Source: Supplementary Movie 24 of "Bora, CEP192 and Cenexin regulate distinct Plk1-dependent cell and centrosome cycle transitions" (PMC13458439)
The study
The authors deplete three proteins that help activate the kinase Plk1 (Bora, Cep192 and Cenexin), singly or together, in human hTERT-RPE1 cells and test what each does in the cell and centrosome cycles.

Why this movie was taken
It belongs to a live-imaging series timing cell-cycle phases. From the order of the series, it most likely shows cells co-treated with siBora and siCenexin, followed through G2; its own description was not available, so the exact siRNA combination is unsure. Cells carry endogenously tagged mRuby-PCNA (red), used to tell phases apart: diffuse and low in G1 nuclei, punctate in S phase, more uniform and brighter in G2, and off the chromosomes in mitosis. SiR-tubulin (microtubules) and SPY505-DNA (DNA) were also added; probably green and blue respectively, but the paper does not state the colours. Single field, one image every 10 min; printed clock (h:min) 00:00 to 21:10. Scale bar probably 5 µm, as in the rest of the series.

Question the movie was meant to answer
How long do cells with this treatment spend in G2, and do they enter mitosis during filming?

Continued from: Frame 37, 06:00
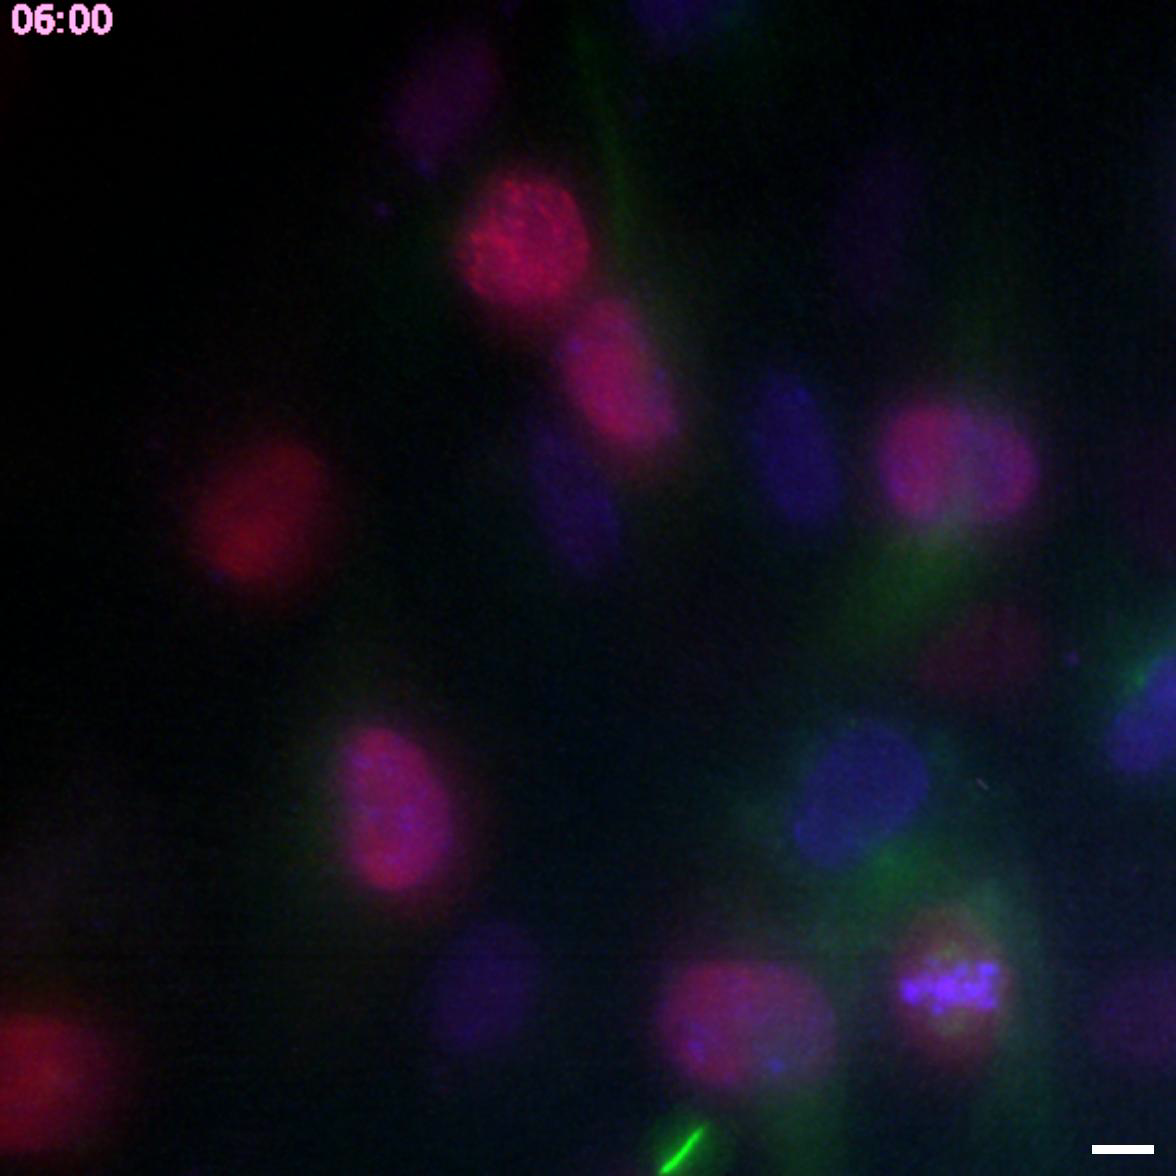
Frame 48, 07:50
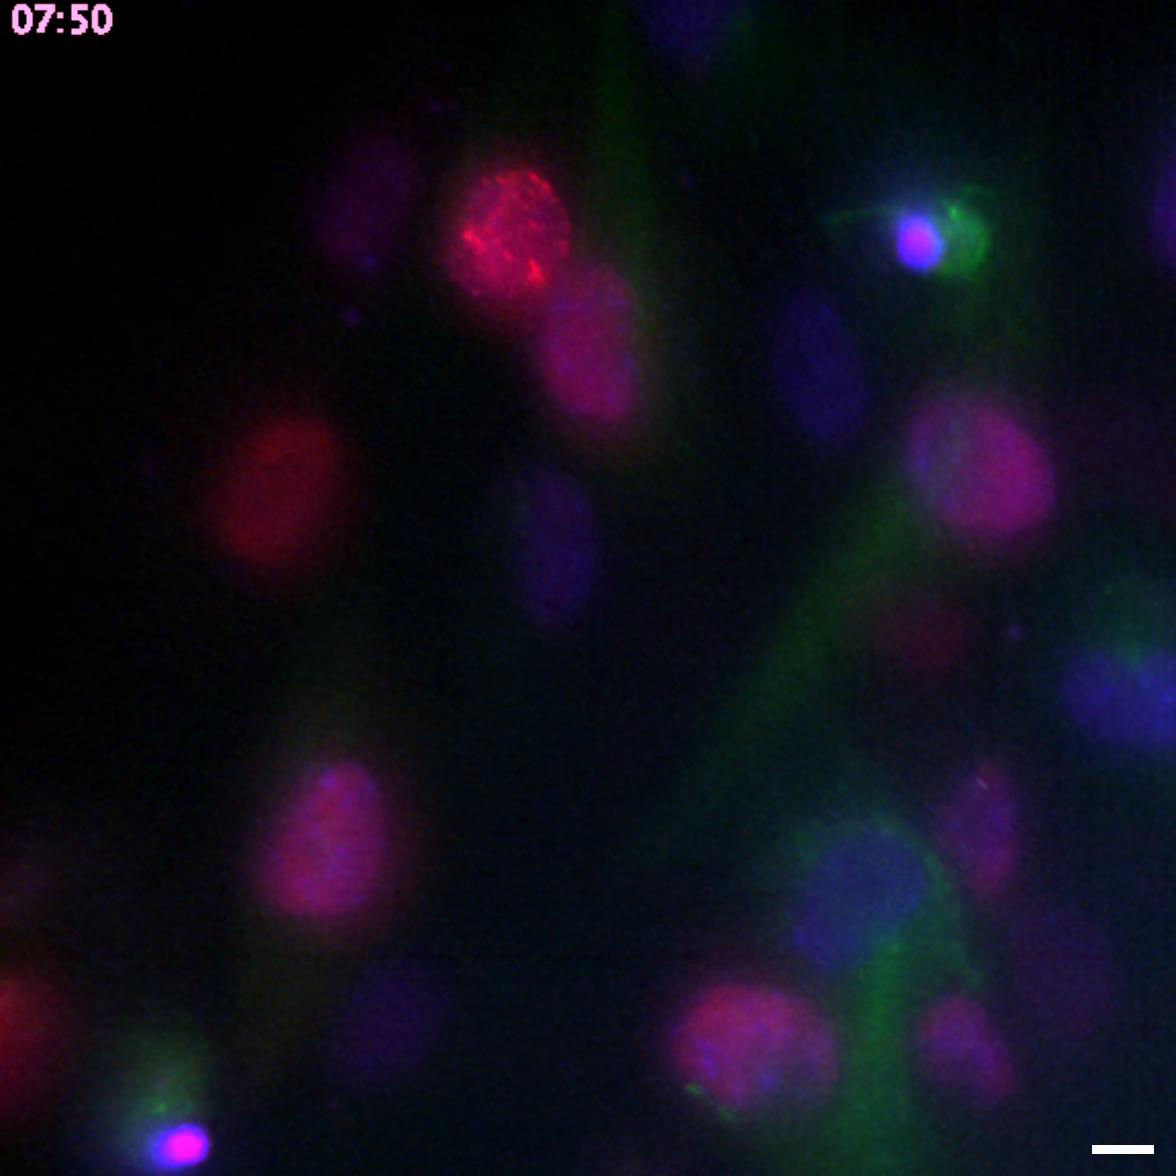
The dividing cell completes mitosis, so its chromosomes were attached well enough to satisfy the spindle checkpoint. Two chromatin masses have separated by 06:20, about half an hour after envelope breakdown, and by 07:50 they are smooth, decondensed daughter nuclei that have taken PCNA back in, as expected in early G1. Whatever was depleted, this cell kept enough Plk1 activity to segregate its chromosomes and exit mitosis.

The upper-left cell is now clearly in S phase: its PCNA foci brighten and coarsen, probably as clusters of active forks enlarge and replication moves to later domains. The upper-right and central G2 cells, about 7 h 30 min and 6 h 10 min in, still have intact nuclei. Both have outlasted the roughly 4 h G2 of one siControl cell in this study, which begins to suggest delay.

A low-PCNA cell in the upper right probably dies. Its nucleus narrows at 07:00, is a ragged bar at 07:10 and collapses by 07:20 into one smooth, dense ball beside a rounded tubulin body. No spindle forms, which fits apoptosis better than mitosis. A similar body appears at lower left.

The microtubule rod turns, thins and nearly vanishes, with no DNA or daughters beside it, so a bridge between dividing cells is unlikely.

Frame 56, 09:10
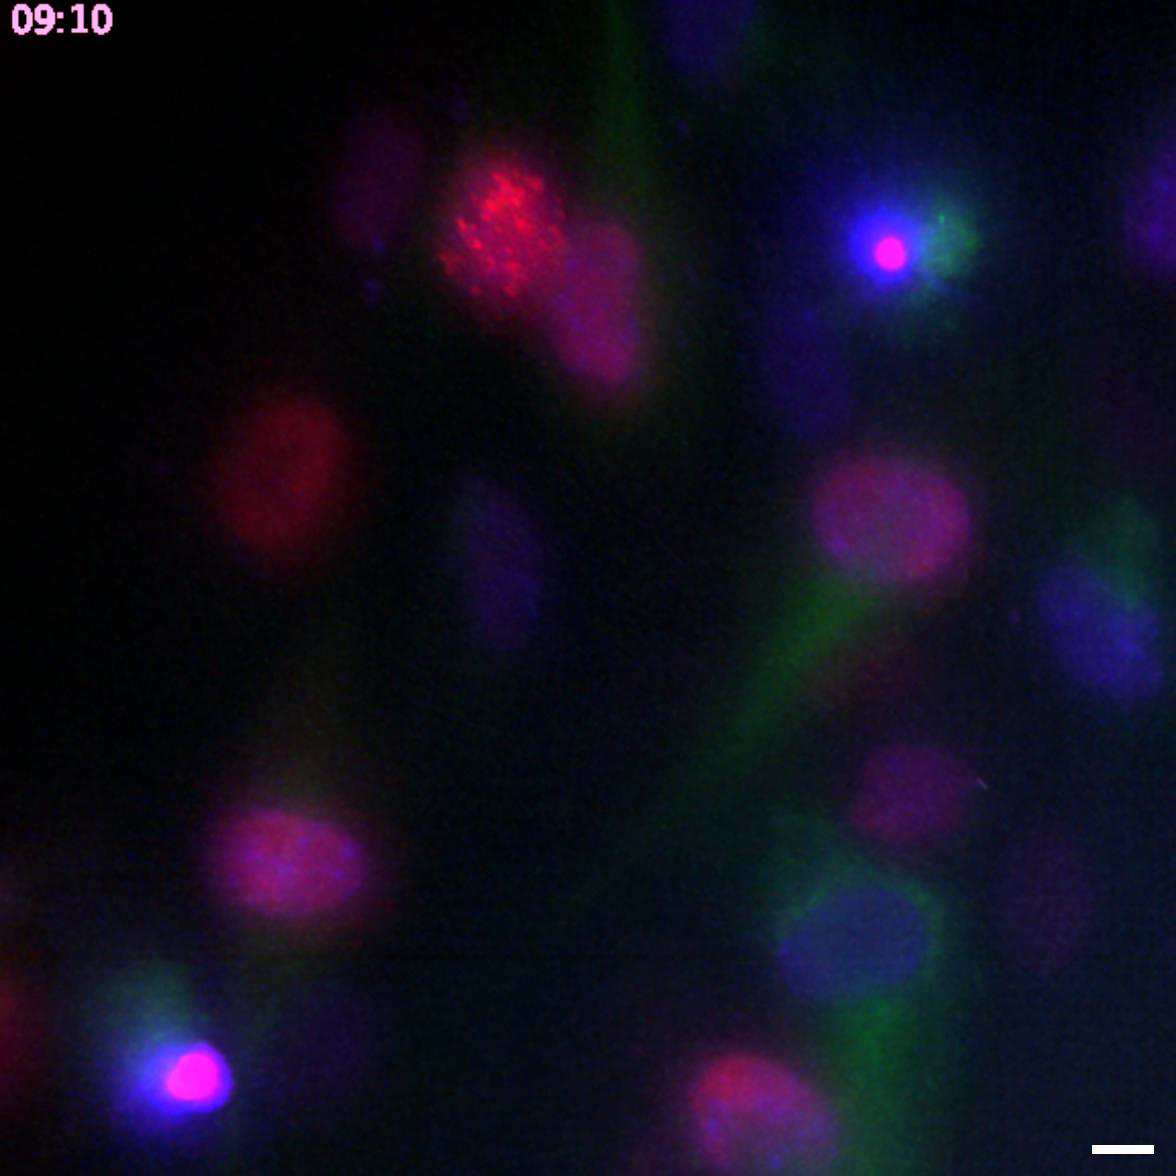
The dying upper-right cell moves into a later stage of death, which strengthens the apoptosis reading. Its chromatin collapses into a smaller, intensely DNA-bright core, while its rounded tubulin body loses its thin process and fades, without ever forming a spindle. The DNA signal also spreads as a halo, probably because the failing membrane lets in more dye. The intense PCNA-channel core could be dye bleed-through, so it need not mean PCNA accumulation. The lower-left body brightens similarly. Whether depletion caused either death is unknown.

The upper-left cell advances through S phase: PCNA foci now fill its nucleus as coarse, bright clusters, probably mid S.

The daughters move apart as they spread. One widens into a round nucleus with smooth, dimmer PCNA, as expected in G1, while the other leaves the field.

No other cell enters mitosis. The central G2 cell, now about 7 h 30 min in, still shows no condensation, so delay looks more likely but still needs a control.

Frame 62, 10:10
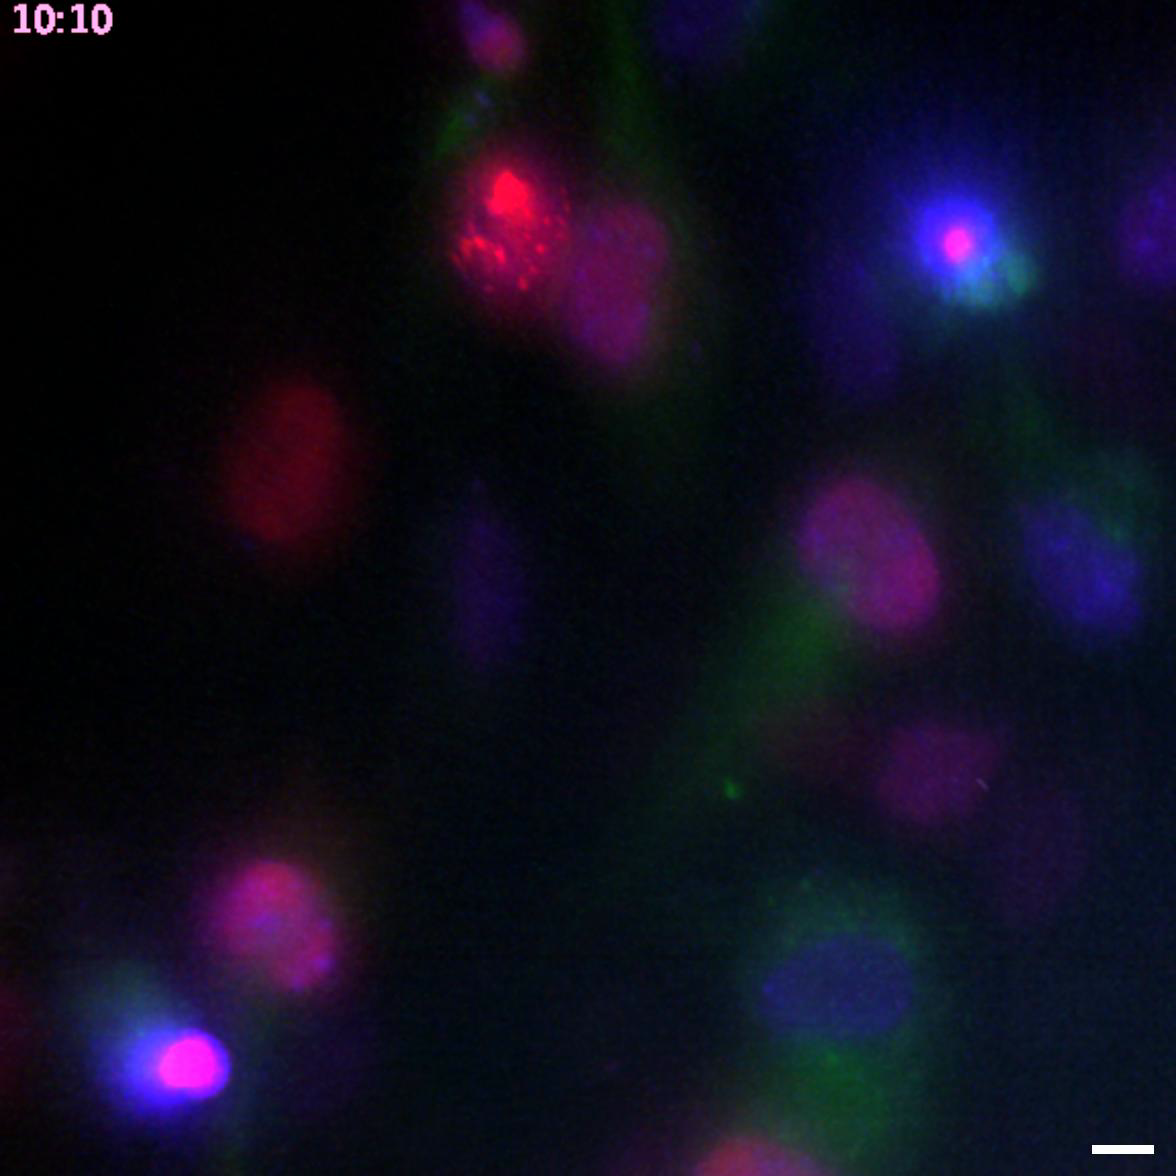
The upper-left cell moves into late S phase. Its many PCNA clusters thin out and one large domain near the upper rim becomes dominant, taking shape from about 09:50, so replication is finishing in most chromatin while one compact block still holds many active forks. The third cell went through the same pattern before entering G2, and a siControl cell of this study also carries one outsized peripheral domain late in S, so this is probably an ordinary late-replicating heterochromatin block; the inactive X remains a guess. Its G2 clock should start soon.

The first cell to enter G2 has migrated from the upper right toward the field centre. About 9 h 50 min past its loss of foci it still has smooth nuclear PCNA, no condensed chromosomes and a one-sided interphase microtubule array, while its nucleus turns. The original central cell, about 8 h 30 min into G2, lies smooth and uncondensed against the S-phase nucleus. The third, about 7 h 10 min in, drifts toward the lower-left corpse. All three have waited well beyond the roughly 4 h of one siControl cell, so delay looks increasingly likely.

A low-PCNA cell beside the S-phase nucleus abruptly pulls its nucleus away after 09:50. By 10:10 a small nucleus, probably the same one, sits beside a newly visible microtubule process, fitting either sudden detachment and retraction or early death.

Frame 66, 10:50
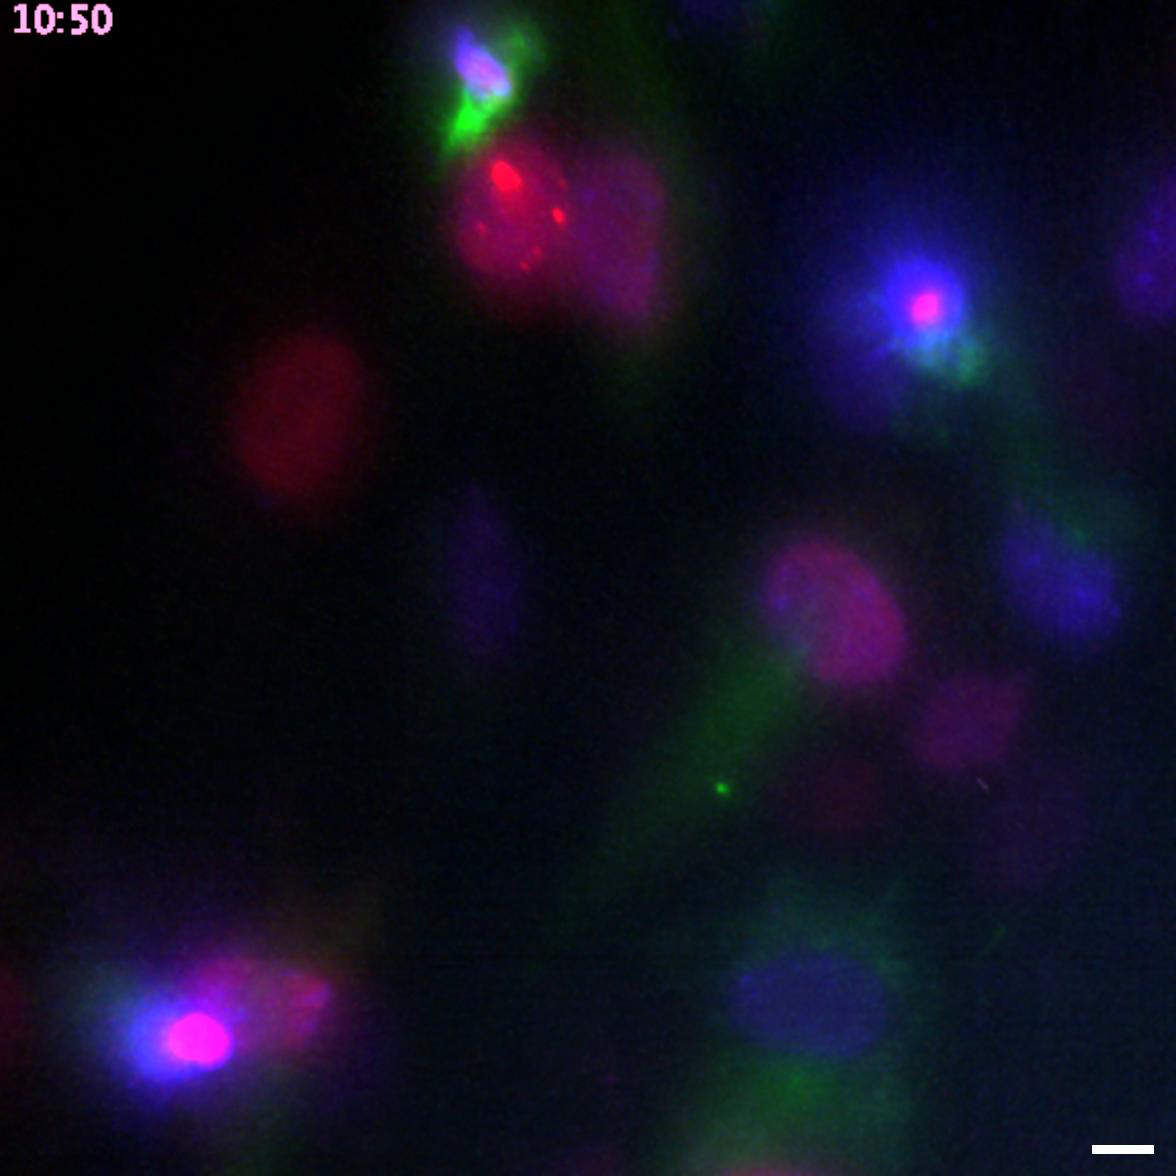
The upper-left cell is finishing DNA replication. Its PCNA clusters thin steadily to one shrinking domain near the upper rim and a few small foci, while diffuse nuclear PCNA remains. This fits clamps being unloaded as most remaining forks terminate, leaving one block still copying, so its G2 clock has not quite started.

The small nucleus beside it now looks more like a dying cell than a simply retracting one. The cell contracts, its DNA signal brightens and a dense microtubule mass builds around the nucleus from 10:20 onward. In other dying cells, microtubules re-form into an apoptotic network during the execution phase [PMC5713361]; no bipolar spindle is visible, although mitotic rounding is not fully excluded.

The first G2 cell, now about 10 h 30 min past its loss of foci and near the field centre, keeps smooth nuclear PCNA without condensation. Its nucleus advances toward its microtubule-rich extension, as in interphase migration. A single bright tubulin spot persists there, more than 10 µm from the nuclear centre; whether it is a centrosome, cilium or remnant is unclear. The second and third G2 cells, about 9 h 10 min and 7 h 50 min in, are also uncondensed. No cell enters mitosis.

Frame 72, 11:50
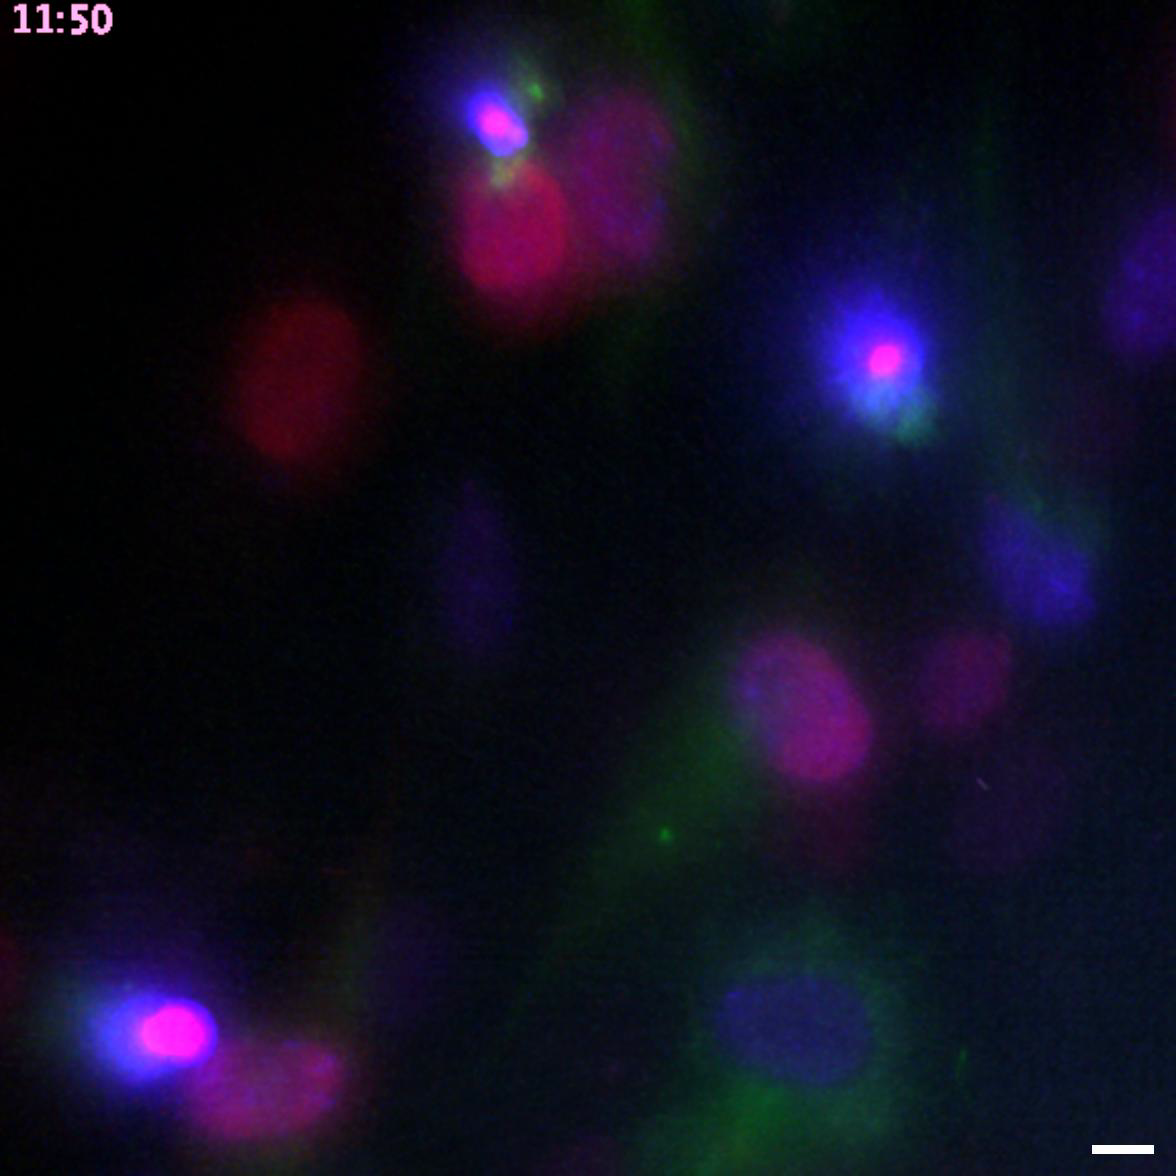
The upper-left cell finishes replicating its DNA and enters G2. Its last large PCNA domain is still bright at 11:00, only a faint trace at 11:10 and gone by 11:20, leaving bright, even PCNA as the final forks terminate and the clamp unloads. Its G2 clock starts at about 11:20. Fine foci were resolvable from about 03:00, and nuclear PCNA had been climbing since the start, so S phase lasted at least about 8 h. Its onset was not resolved, so slowing of S phase cannot be judged.

The cell beside it is now best read as apoptotic. Its dense microtubules fade while its chromatin shrinks into one compact, DNA-bright body, without a spindle or separating chromosomes, which makes the mitotic alternative unlikely.

The first G2 cell, about 11 h 30 min in, still has an intact, uncondensed nucleus, and so do the second and third, about 10 h 10 min and 8 h 50 min in. Three G2 cells waiting this long further favours delay or arrest. The first cell's nucleus keeps moving toward its extension and the tubulin spot advances ahead of it, about 15 µm from the nuclear centre. The spot therefore probably belongs to this cell, perhaps as a centrosome or cilium, rather than being a stationary remnant.

